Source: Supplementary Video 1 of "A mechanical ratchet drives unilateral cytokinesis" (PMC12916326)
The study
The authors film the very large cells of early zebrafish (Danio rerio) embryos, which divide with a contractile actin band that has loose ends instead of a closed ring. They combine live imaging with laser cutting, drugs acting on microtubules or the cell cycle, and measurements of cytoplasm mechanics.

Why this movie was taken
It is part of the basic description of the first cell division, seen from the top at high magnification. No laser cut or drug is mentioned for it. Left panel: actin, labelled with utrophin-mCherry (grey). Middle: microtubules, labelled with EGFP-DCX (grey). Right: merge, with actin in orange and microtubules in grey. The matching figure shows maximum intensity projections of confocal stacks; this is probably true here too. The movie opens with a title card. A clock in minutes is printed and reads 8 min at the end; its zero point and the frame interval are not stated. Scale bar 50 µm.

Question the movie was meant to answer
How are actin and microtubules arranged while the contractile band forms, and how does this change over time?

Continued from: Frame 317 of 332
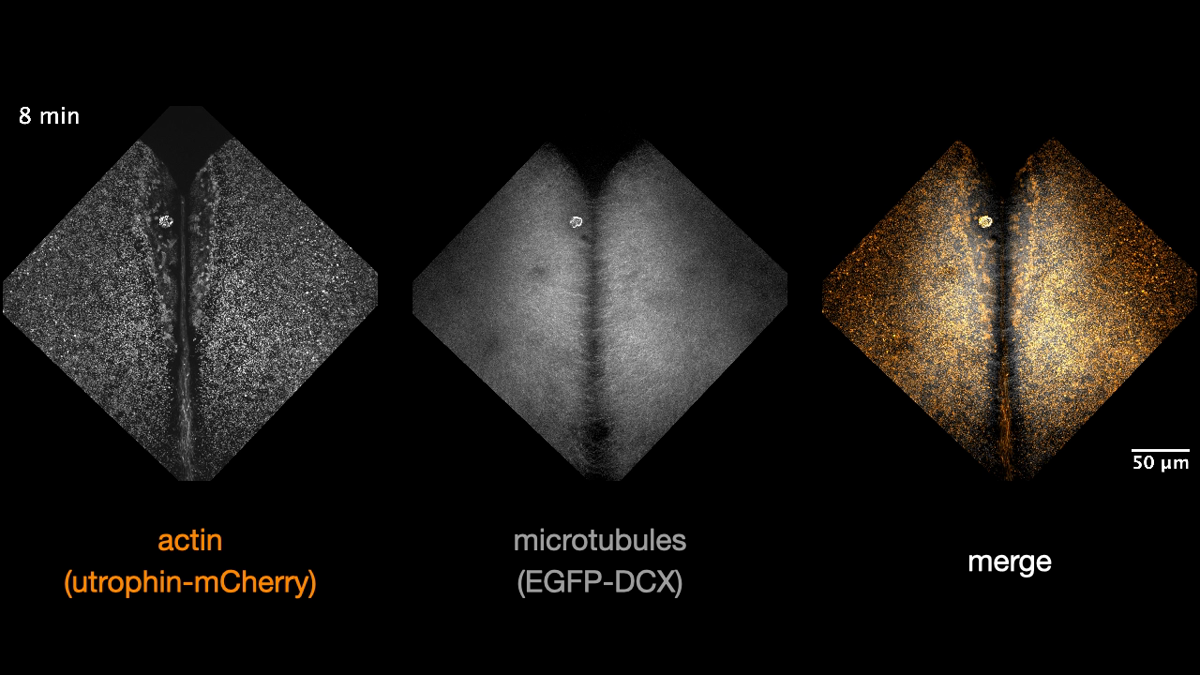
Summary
The zebrafish zygote builds its first division machinery as a wave from older to younger cortex: microtubule asters mark the plane, actin assembles along it, then the surface remodels and sinks. At 0 min two asters already meet near the presumed polar body, with probable remains of the spindle midzone between them, while cortical actin is still speckled. By 1 min a faint line poor in puncta and edged by actin appears there, and by 3 min a thin band lies in the DCX-poor boundary, which runs some 30–50 µm ahead of it. The boundary probably activates RhoA locally, as in other large embryos, although a shared cell-cycle signal could give the same order. From 3 to 6 min the band's visible end advances about 60 µm, the band straightens, and lengthwise filaments appear. Actin puncta clear beside it, and diffuse actin fills the older part of that zone from 4–5 min. Transverse microtubules appear first beside the older band and by 7–8 min along the whole visible gap, which stays DCX-poor. A notch that removes both markers probably marks furrow ingression. The other band end leaves the view early.

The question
The movie answers the arrangement and its timing clearly within this field, and only partly for the whole band. Asters on either side leave a microtubule-poor boundary before actin gathers (frame 197). The band then lengthens inside this boundary, one to two minutes behind it at first (frame 242). Its actin becomes lengthwise, while short microtubules point roughly perpendicular to it along both edges and then within the gap, older part first (frames 287 and 317). Frames 54, 106, 151 and 181 show the actin sequence in more detail. One apparently unperturbed embryo cannot show whether asters cause band growth, stiffen the cytoplasm or bear the band's load, so the title card's "mechanical ratchet" is not tested here.

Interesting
First, actin puncta clear mainly on the polar-body side at 2–3 min, and on both sides from 4 min. The one-sided clearing extends about 90 µm away from the polar body, so that body alone is an unlikely cause; the cortex may be pulled or cleared unevenly by the slightly bent band. I am confident of the asymmetry here but not of its cause; tracking puncta and a membrane marker in many embryos would test it.

Second, diffuse, patchy actin follows the tip along both sides of the band at about 20 µm per minute. It may be new cortex formed at a set age of the band, perhaps pericleavage actin. I am fairly sure of the sequence but unsure of its origin; photobleaching, membrane labelling and side views would separate new assembly from exposed furrow walls.

Third, two intense DCX bodies about 22 µm apart flank the plane under the presumed polar body at 0 min and are gone by 1 min. They are probably the two halves of the spindle midzone, because they straddle the aster boundary and another embryo of the study shows a bright spindle stalk in this place. If so, the band may start here because spindle and aster signals coincide, as Aurora B mutants suggest [PMC2686166]. My confidence is moderate; DNA and midzone labels, filmed from anaphase, would decide.

